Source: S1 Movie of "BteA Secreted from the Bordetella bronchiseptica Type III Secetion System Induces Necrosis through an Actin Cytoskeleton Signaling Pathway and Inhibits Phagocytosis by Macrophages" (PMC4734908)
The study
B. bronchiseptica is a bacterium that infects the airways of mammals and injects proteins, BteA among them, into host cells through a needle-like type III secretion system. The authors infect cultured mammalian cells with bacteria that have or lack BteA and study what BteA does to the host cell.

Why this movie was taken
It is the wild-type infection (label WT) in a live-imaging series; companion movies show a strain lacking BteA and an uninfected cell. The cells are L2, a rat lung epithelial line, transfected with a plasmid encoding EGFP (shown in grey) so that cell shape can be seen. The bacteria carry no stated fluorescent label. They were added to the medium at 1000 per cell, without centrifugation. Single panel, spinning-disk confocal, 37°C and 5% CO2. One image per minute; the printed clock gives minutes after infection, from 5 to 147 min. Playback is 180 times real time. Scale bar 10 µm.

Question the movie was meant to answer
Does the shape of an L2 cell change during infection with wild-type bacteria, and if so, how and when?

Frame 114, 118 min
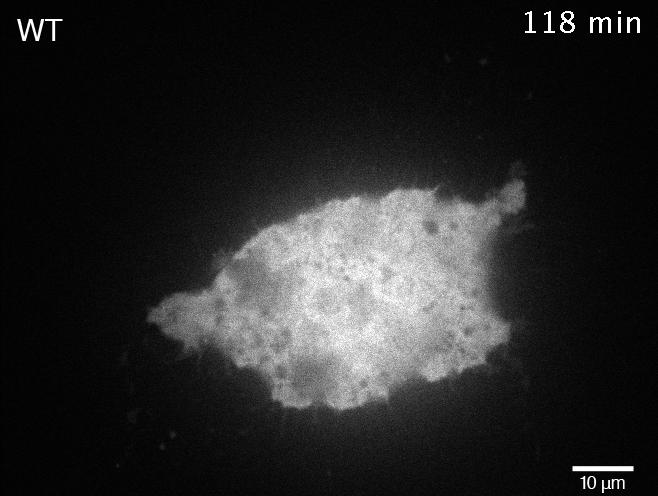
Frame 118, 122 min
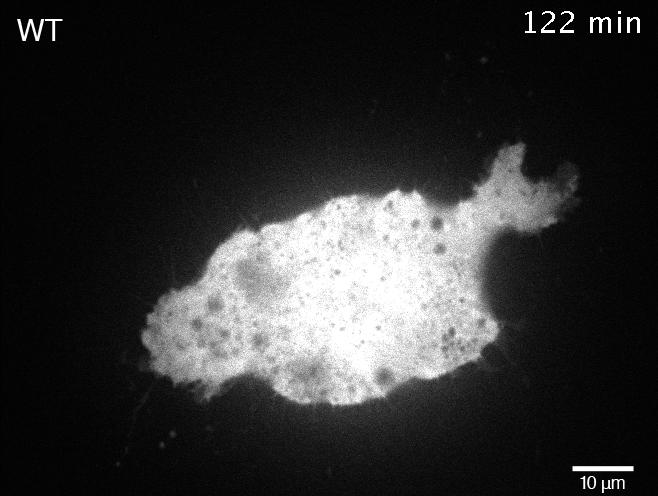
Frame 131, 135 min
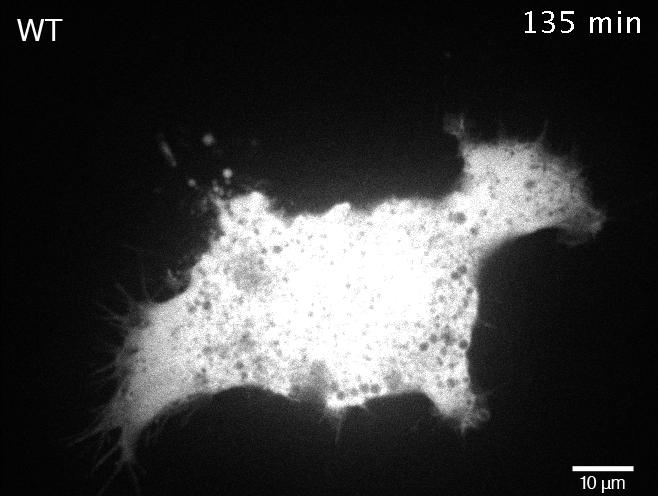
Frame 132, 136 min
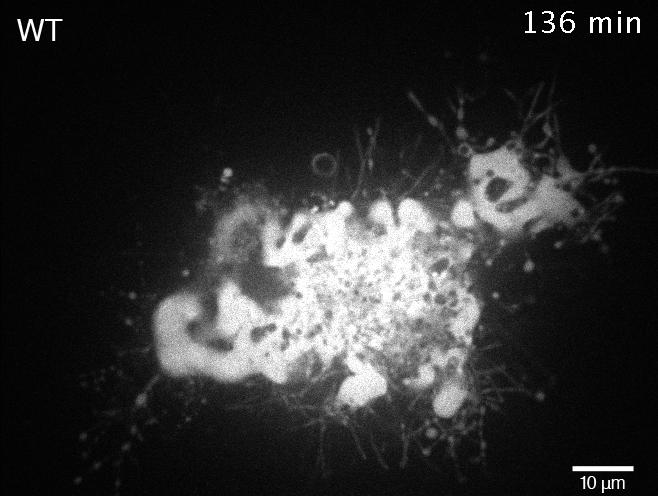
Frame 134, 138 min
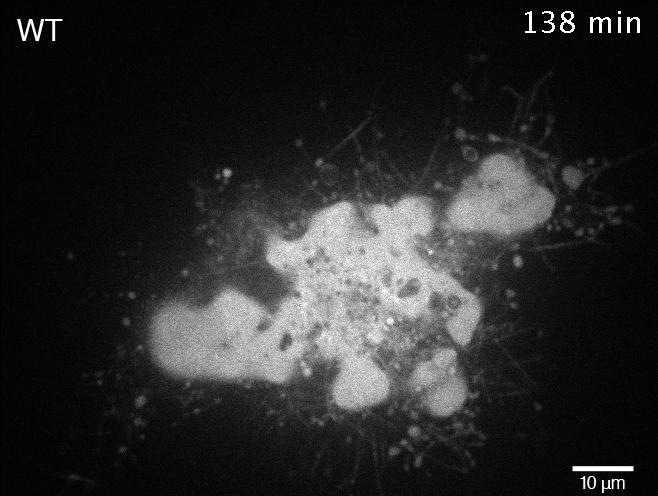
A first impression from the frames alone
The gaps between the terminal blebs lie where two old ventral patches were. When the cell collapses at 136 min, the dim gap between the left lobe and the body sits close to the site of the heart-shaped patch seen at 86-118 min. The dim gap between the left lobe and the rounded lower bleb sits close to the site of the central oval. Both gaps persist at 138 min. At 122-134 min the cell covered both sites with bright cytoplasm, and faint patches reappear near them at 135 min. Terminal swelling may therefore not be random: regions arched off the substrate for more than an hour may stay lifted, or fail differently, while cytosol bulges around them. The notes treated the gaps only as spaces between blebs or lifted underside. The plain alternative is that the section dropped at 136 min and simply cut the old arches again.

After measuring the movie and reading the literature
One death gap reopens over an old patch
When this one infected cell collapsed into swollen blebs, one dim gap opened where its underside had long been dim, a second fits only weakly and most other such patches left no gap, so the old patches do not in general predict the gaps.

The test that the biological claim needs, a z-stack or contact image through blebbing in several cells, cannot be run here. The patch-by-patch test that can be run came out mostly against it.

This wild-type-infected cell carries dim patches in its low confocal section that hold nearly fixed positions while it shrinks. At 136 min it breaks into swollen lobes with dim gaps between them. The reader proposed that two gaps lie over two old patches.

One of the two holds up. The recent heart mask is 60-67% gap at 136 min and 95% at 138 min, against 6-12% for masks equally far from the edge, and none of 503 such masks is as dim. The oval overlaps its gap, but no more than its nearness to the rim predicts. Beyond those two the rule fails: 2 of 9 patches present at 90 min, and 1 of 3 at 118 min, end significantly dim. Four of 6 interior patches are 0-7% gap, one lying under a bright lobe. In reverse, 4 of 7 deep gaps at 136 min sit on old patches and 3 of 7 do not.

The overall intensity pattern does carry over. Maps from 36 to 114 min correlate with the collapsed cell at 0.33-0.59, far above distant shifts. But the correlation remains 0.42, with a thin margin over the best far shift, when every patch is excluded. It shows that the cell's basal pattern stays registered, not that patches guide blebs.

The supposed bright cover at 122-134 min is partly display clipping, although the sites do brighten. Both patches are visible again at 135 min, before the collapse.

The likeliest account is therefore plain: a persistent basal feature at the heart site was hidden, then cut again. That is inference, since focus was not recorded and brightness does not track patch contrast across earlier frames. Two facts go against a pure re-cut: the gap is deeper than the patch had been, and it grows into an emptied arm. The arm's retreat alone might open it. 'Arched off the substrate' and any effect on swelling are untested.

S4, the only other blebbing movie, is inconclusive, with 3 of 15 comparisons below 0.05. The controls do not collapse.

The source prints these frames in Fig 1 without remarking on the alignment; Fig 2 does not address it, and S1 Fig could not be opened. Balloon blebs under BteA are known, as is bleb placement by geometry in Dictyostelium. What is left as new is one coincidence in one cell.

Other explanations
1. Old arches steer terminal swelling: about 0.12. For: heart gap deeper than the patch and bordered by smooth lobes. Against: 7 of 9 patches not significantly dim; 4 of 6 interior patches 0-7% gap, one under a bright lobe; no repeat in S4.

2. Edge geometry for the oval and rim patches: about 0.7 for those. Gap fraction falls from 68% within 10 px of the edge to 3% beyond 45 px. It does not explain the heart, 51-53 px in.

3. Emptied upper-left arm: the heart gap merges with the arm's collapse and the edge notch, so retreat of the arm alone could open it: about 0.15. Seen in checks, no test separates it.

4. Chance for the single heart match: about 0.1. The heart was chosen after looking; 9 patches were available; shifted masks are not independent. Joint rotation tests for frames 106-114 gave p 0.000-0.016, but frames 94-98 gave up to 0.098.

5. General persistence of fixed texture and thickness rather than patches: supported in part, since correlation remains 0.42 with all patches excluded.

6. Fixed organelles or vacuole clusters: cannot be excluded.

Rivals overlap, so figures do not sum to one.

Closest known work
PMC11633230 (passages opened), nearest: BteA causes non-retracting balloon blebs then permeabilisation in HeLa. Same terminal event. Left as new: only that one gap in one cell coincides with one old dim patch.
PMC5532237 (passages opened): in Dictyostelium geometry and membrane-cortex adhesion predict bleb sites. Same idea of non-random placement; differs in living cells and side contour.
PMC4734908 (source, passages and Figs 1-2 opened): same cell, alignment not reported.
PMC5709380 and PMC8293990 (not opened, seen): bleb mechanics and pyroptotic swelling; leads only.

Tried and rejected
- Per-patch edge-matched test: 2 of 9 (90 min) and 1 of 3 (118 min) pass; against a general rule.
- Oval alone: not significant.
- Reverse coverage: 3 of 7 deep gaps at 136 min not on patches; 1 of 4 fully on patches at 138 min.
- Joint overlap: strong for frames 106-114, weaker for 94-98 (p up to 0.098); one comparison peaked elsewhere (frame 110 to 136 min, best at dx -42).
- Excluding all patches: r 0.42, far maximum 0.39.
- S4: 3 of 15 comparisons p<0.05, not corrected.
- Brightness as focus proxy: not supported.
- Clipped 127-130 frames: r 0.08, p 0.12, uninformative.
- Cannot be run: z-stack, membrane marker, interference contact image, independent blebbing cells.

